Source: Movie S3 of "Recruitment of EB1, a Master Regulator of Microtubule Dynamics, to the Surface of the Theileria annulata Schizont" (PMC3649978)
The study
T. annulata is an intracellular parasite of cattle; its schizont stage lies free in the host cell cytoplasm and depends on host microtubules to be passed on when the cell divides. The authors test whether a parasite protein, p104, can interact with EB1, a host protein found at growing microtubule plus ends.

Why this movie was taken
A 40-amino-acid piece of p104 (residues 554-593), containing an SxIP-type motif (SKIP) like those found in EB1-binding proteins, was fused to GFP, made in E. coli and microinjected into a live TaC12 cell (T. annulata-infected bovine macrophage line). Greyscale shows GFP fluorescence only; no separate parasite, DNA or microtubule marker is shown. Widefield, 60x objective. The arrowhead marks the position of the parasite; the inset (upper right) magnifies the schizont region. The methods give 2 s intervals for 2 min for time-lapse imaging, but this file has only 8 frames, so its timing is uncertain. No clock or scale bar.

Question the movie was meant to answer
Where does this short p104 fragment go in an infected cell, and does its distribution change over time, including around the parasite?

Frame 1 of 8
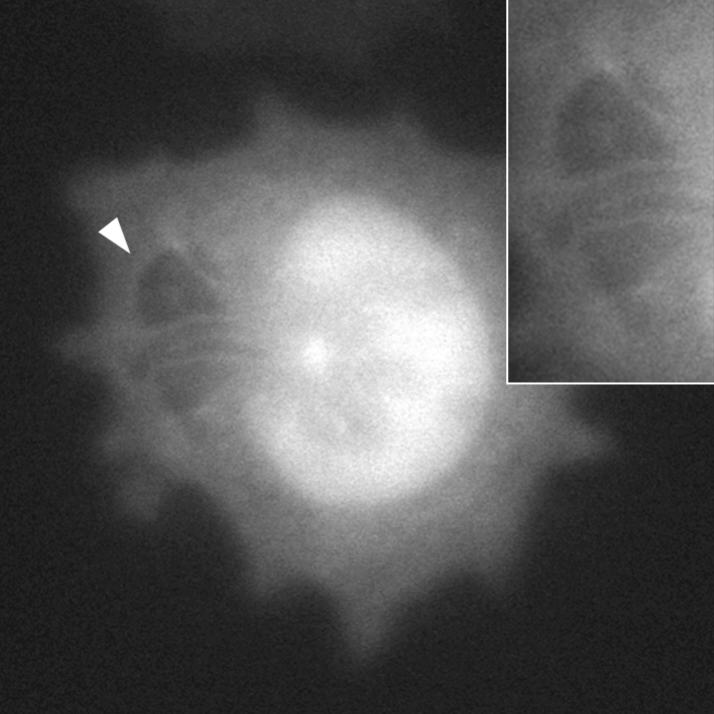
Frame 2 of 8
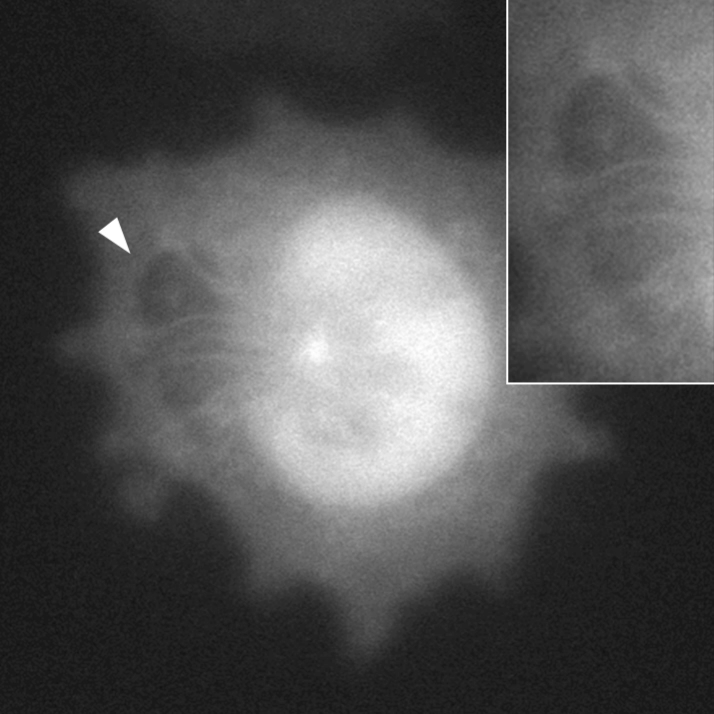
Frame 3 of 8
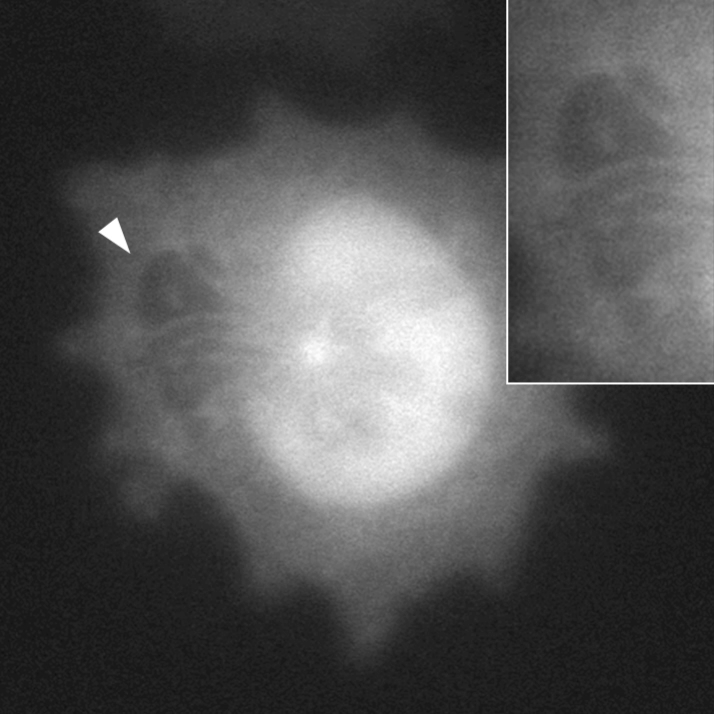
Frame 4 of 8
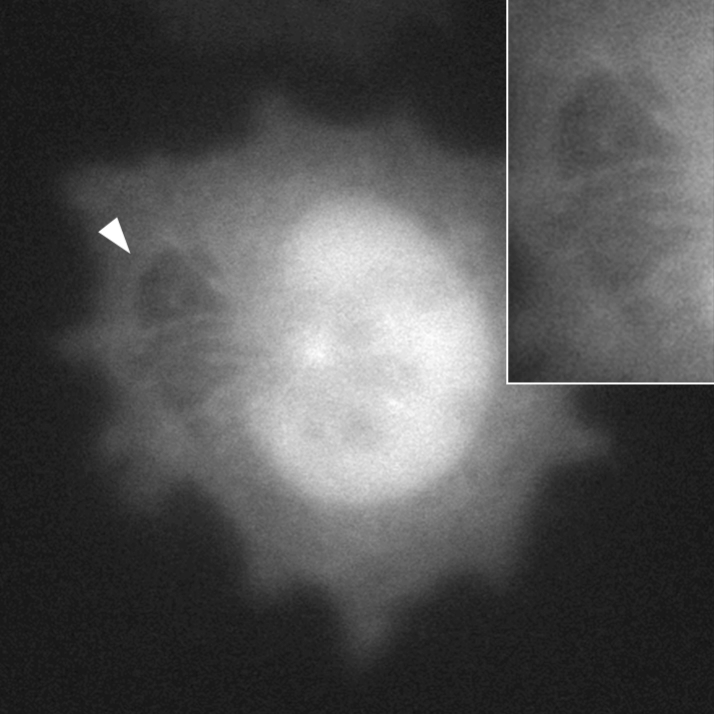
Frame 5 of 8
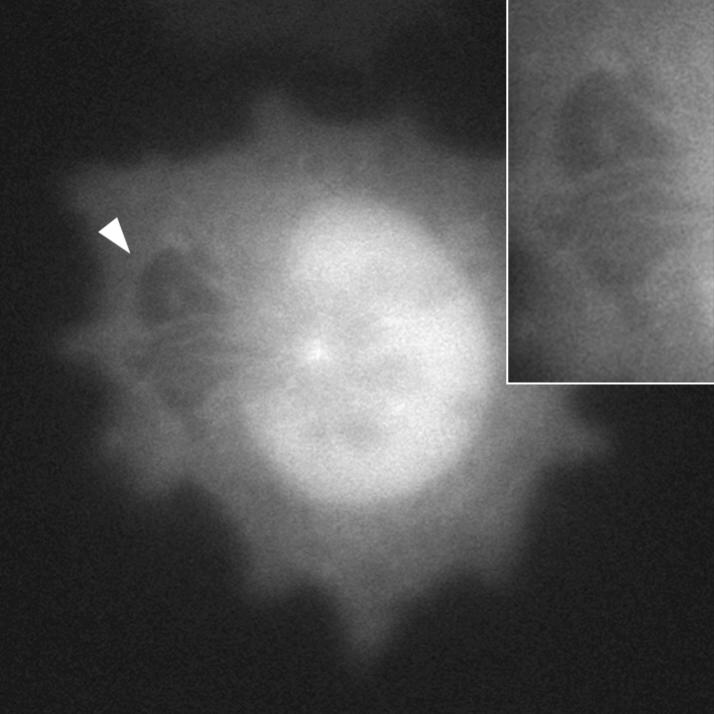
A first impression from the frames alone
A single stable focus of fragment, with strands converging on its side of the nucleus. Frames: one compact focus is brighter than the already bright nucleus, holds its position in every frame and varies in sharpness (weaker at frame 4, tightest at frame 7). Strands from the schizont region point toward it but are lost against the nucleus before reaching it. Knowledge: EB1 is found at centrosomes as well as plus ends. Inference: 40 residues of p104 may be enough to reach the host centrosome, through EB1 or the many young microtubule ends there, which would put the parasite at the edge of a host aster. A nuclear body remains possible.

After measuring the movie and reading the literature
Parasite protein fragment marks the host centrosome
In the one cell filmed, a short piece of a Theileria surface protein sits in a single fixed bright spot overlapping the host nucleus, which the authors themselves already name as the host centrosome.

The schizont of Theileria annulata lies free in the host cytoplasm and hangs on to host microtubules. The authors injected a 40-residue piece of its surface protein p104, fused to GFP, to see where it goes. The first reader noticed one fixed bright spot overlapping the host nucleus and suggested the centrosome.

What cannot be tested comes first. This is one cell with one channel: no centrosome or DNA marker, no depth, no mutant fragment. The one internal test, whether the strands beside the parasite converge on the spot, did not confirm it. Of four traceable strands, all run to that side of the nucleus, but extrapolated they pass the spot by 5, 14, 30 and 32 pixels; a ridge-orientation test also failed to single it out.

The spot itself is real, in 8 of 8 frames. It holds position within about 4 pixels, is 22-30% brighter than its surroundings, and its filtered peak of 21-27 exceeds every other tested nuclear feature, at most 15.5. It is not brighter than the whole nucleus, since the right side reaches about the same level. Drift, repeated frames, clipping and bleaching do not explain it. The changes in sharpness are too small to interpret.

The centrosome remains the best reading, about 90% likely, mostly on evidence from other cells. EB1-GFP forms a similarly stable focus beside the schizont in Movie S1. In the interphase cell of Figure 5B, the endogenous EB1 aster is centred over the DAPI-stained nucleus with the parasite at its edge, nearly the geometry here. Figure 1B shows a tubulin aster centred beside the nucleus and schizont. So overlap with the nucleus is weak evidence for a nuclear body, though that and an aggregate are not excluded. Movie S2, a longer fragment in a COS-7 cell, had no stable focus by the same measure.

The paper already says it: the fragment strongly labelled the centrosome of microinjected TaC12 cells and tracked microtubules growing from it, and the movie legend repeats this. It also proposes that p104 helps capture microtubules coming from centrosomes. None of the figures opened shows this fragment or a centrosome marker, so the naming is the authors' reading. That EB1 carries the fragment there is inferred from longer constructs and is untested for this one. Another SxIP protein, Cep169, is known at centrosomes and plus ends.

Verdict: the spot is correctly seen, the convergence is not established, and the inference is the movie's own published message. Only small measurements are new.

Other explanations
(1) Nuclear body or intranuclear aggregate, about 7%: for, the focus overlaps a GFP-rich nucleus and is no brighter than its right side; against, it is the only compact nuclear focus and Fig 5B shows an EB1 aster projecting over a nucleus. Not excluded without depth. (2) Cytoplasmic aggregate or injection residue over or under the nucleus, about 3%: for, bacterial protein was microinjected and fragment-level controls are absent; against, single and fixed, matches the EB1 focus. (3) Imaging artefact, under 1%: against, sigma 11-14 px, mostly unclipped, frames differ. Mechanism rival: binding to a centrosomal protein other than EB1, not tested by this movie.

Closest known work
PMC3649978 (source, opened): same fragment, cell, movie and conclusion; left as new only the pixel measurements. PMC6033098 (opened, passages): Jakmip1-V5 at centrosomes in TaC12 cells; a host protein. PMC4613824 (opened, passages): Cep169, an SxIP protein at centrosome and plus ends; a host protein that colocalises with CDK5RAP2. PMC2946958 (opened, passages): schizont and host spindle microtubules; the centrosome passages do not concern p104. PMC5566832 (not opened; abstract): CLASP1 at the schizont.

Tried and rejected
Drift, duplicated frames, clipping and bleaching as causes of the focus: rejected. Convergence of strands on the focus: two methods, neither confirmed it (ridge orientation; traced strands, 2 of 4 near the focus), so the claim is dropped. Sharpness change as biology: too small and compatible with focus or noise. Focus brighter than all of the nucleus: only locally true. First peak search: wrong window, discarded.

